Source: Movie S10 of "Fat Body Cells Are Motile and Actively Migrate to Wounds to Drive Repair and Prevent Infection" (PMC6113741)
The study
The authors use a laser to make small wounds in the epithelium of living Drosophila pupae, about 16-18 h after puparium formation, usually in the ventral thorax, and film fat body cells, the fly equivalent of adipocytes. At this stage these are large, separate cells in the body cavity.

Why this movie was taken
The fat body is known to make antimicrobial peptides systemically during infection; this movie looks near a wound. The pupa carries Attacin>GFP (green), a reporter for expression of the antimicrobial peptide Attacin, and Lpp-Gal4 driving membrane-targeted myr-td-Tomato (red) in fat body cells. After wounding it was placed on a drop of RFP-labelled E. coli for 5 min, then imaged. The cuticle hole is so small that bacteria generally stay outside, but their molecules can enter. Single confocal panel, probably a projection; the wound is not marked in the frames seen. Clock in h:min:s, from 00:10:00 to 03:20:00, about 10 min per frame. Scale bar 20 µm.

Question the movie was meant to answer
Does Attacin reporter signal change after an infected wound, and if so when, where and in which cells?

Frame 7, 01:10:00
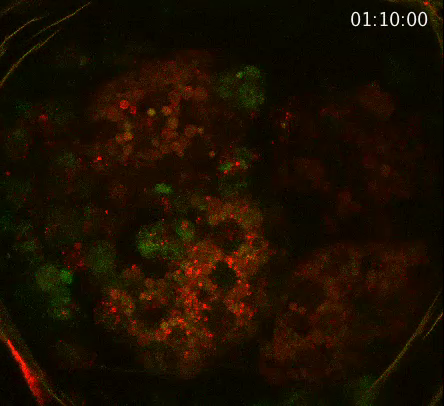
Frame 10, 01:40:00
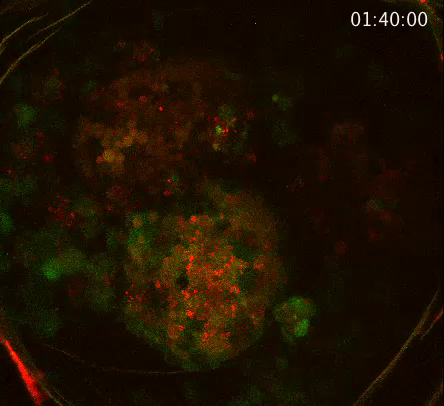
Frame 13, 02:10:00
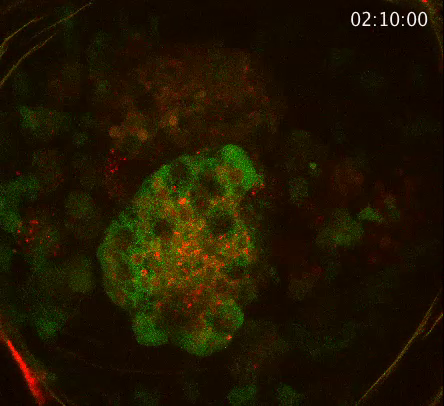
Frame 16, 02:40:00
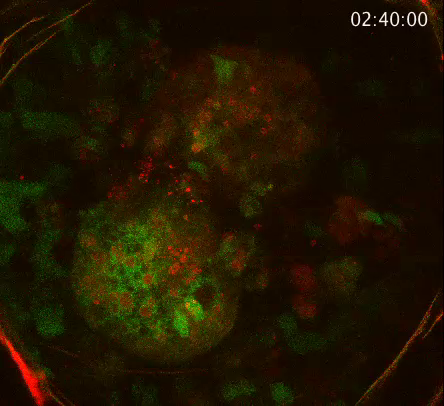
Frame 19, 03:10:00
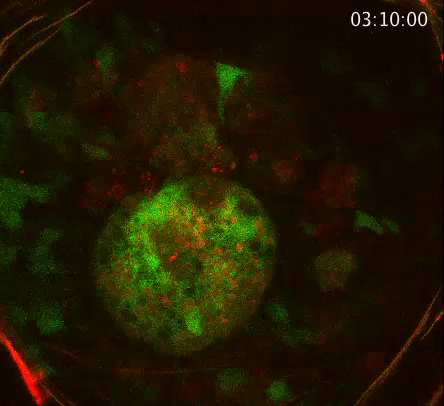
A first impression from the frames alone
One fat body cell strongly induces Attacin while its close neighbour stays almost off. Seen: Attacin>GFP fills the lower cell from 1 h 10 min to 1 h 20 min and becomes strong by 2 h 10 min. The upper cell, nearly touching it, gains only a weak haze, roughly a fifth as much. Known: peptidoglycan spreads in hemolymph and activates Imd in fat body, so a purely systemic signal would be expected to reach both cells. Inference: the response may depend on very local peptidoglycan or wound contact, or on cell-intrinsic Imd sensitivity. The upper cell may lie deeper, so part of the difference could be optical.

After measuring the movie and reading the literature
Wound-plugging fat cell outshines its neighbour in Attacin reporter
In one pupa, the fat cell plugging an infected wound gained about five times more antimicrobial reporter signal than the one cell next to it, but that neighbour also responded, and much of the gap may be because it lies deeper.

What cannot be tested comes first: there is one Attacin movie, one pair of cells and no depth information, so the cause of the difference is open.

Two fat body cells sit almost touching beneath an infected wound. The first reader saw one switch on Attacin>GFP while the other stayed nearly dark, with about a fifth of the gain. The fifth is right: the upper cell's gain over baseline is 0.20-0.24 of the lower cell's from 2 h onward. 'Almost off' is too strong, because the upper cell rises 2.6-fold over its own baseline. The rise follows the cell's outline and empty space beside it does not brighten, although a neighbouring patch does, so some overlying signal is possible.

Depth matters. The upper cell is also dimmer in the red fat-cell marker. Dividing green by red narrows the gain gap to about 2-3-fold and removes the apparent delay: the two cells reach half of their own plateaus at 112 and 115 min. The upper cell's red dips just when its green lags. I therefore withdraw the lag that I first reported. In Movie S2, without infection and with constitutive GFP, the wound cell is 0.94 to 3.96 times as bright as its neighbours, with 4 of 10 ratios above 2, and the side view shows a dim neighbour far below. Such contrasts need no difference in immune induction.

The paper already covers the biology. Figure 5F uses this movie at 3 h 10 min, outlines both cells and marks the wound on the lower one. The text reports Attacin upregulation in cells plugging the wound and up to 50 um away, but not in distant cells or uninfected wounds. The upper cell's centre is roughly 45 um from the mark, so a weaker response there is within the authors' account. They do not measure the pair.

My reading: both cells respond to a local signal, probably more strongly at the plug, with depth exaggerating the contrast (60%). Equal induction seen through more tissue is a serious rival (25%), because red light should be lost less than green and so under-corrects. An intrinsic difference remains possible; larval fat body cells vary downstream of peptidoglycan receptors, though Attacin-A was on in all of them. Peptidoglycan can act at long range, which neither requires nor forbids a gradient near a tiny hole.

What is left as new is a 2-3-fold residual in 1 of 1 pair. It is a lead of low weight; the main fact, induction in the wound cell, is the paper's own conclusion.

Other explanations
1) Equal induction, difference optical (about 25%, raised from 10%). For: upper is dimmer in red, its red dips when its green lags, no lag in green/red, up to 4-fold depth-like contrast with constitutive GFP; GFP is expected to attenuate more with depth than tdTomato (established knowledge), so red under-corrects; lipid-rich fat body cells scatter light enough to hide their lower halves. Against: a 2-3-fold gap remains after normalisation, and the cells had similar green/red at the start.
2) Cell-intrinsic difference in Imd responsiveness (about 10%). For: larval fat body cells vary downstream of receptors. Against: Attacin-A was strongly on in all larval fat body cells there; the brighter cell here is the one on the wound. One pair cannot separate these.
3) Upper haze is mainly overlying epithelial or blood cells, so upper is truly off (about 5%). For: some epithelial cells induce Attacin, bright patches overlie the upper cell, the patch on its left brightens. Against: haze follows the cell outline, and its 25th percentile rises too (2.7 to 13.8).

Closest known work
Nearest: PMC6113741 (opened), the source: same movie, same local claim, both cells drawn; left over is only the unquantified contrast in one pair.
PMC12885378 (passages opened): single-cell AMP reporter heterogeneity in larval fat body after systemic E. coli, set downstream of receptors, not by bacterial location; differs in stage, attached tissue, systemic injection, mainly Diptericin; Attacin-A was on in all cells.
PMC2787014 (passages opened): small peptidoglycan fragments diffuse and trigger the systemic fat body response in adults; no single-cell wound distance.
PMC12148041 (passages opened): unwounded pupal fat body cell swimming; light scattering hides lower half of cells; the searched passages show no Attacin.
PMC6101747: abstract opening only.

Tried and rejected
Delayed onset in the upper cell: withdrawn; present in raw green, absent in green/red at own-plateau thresholds. My earlier 20-30 min lag used one fixed threshold (0.5), which a dimmer cell reaches later by construction. Earlier statement that the reader's 'a fifth' was wrong: withdrawn. Global gain or background rise: rejected. Clipping: rejected for green in four frames. ROI placement: +/-10 px shifts do not alter the ranking. Other fat cells as controls: right cell (f1-7, green/red 0.06-0.13) and lower-right cell (f7-9, 0.23-0.26) show no rise but fade or leave too early to inform. mmc8 and mmc9 viewed for geometry only.

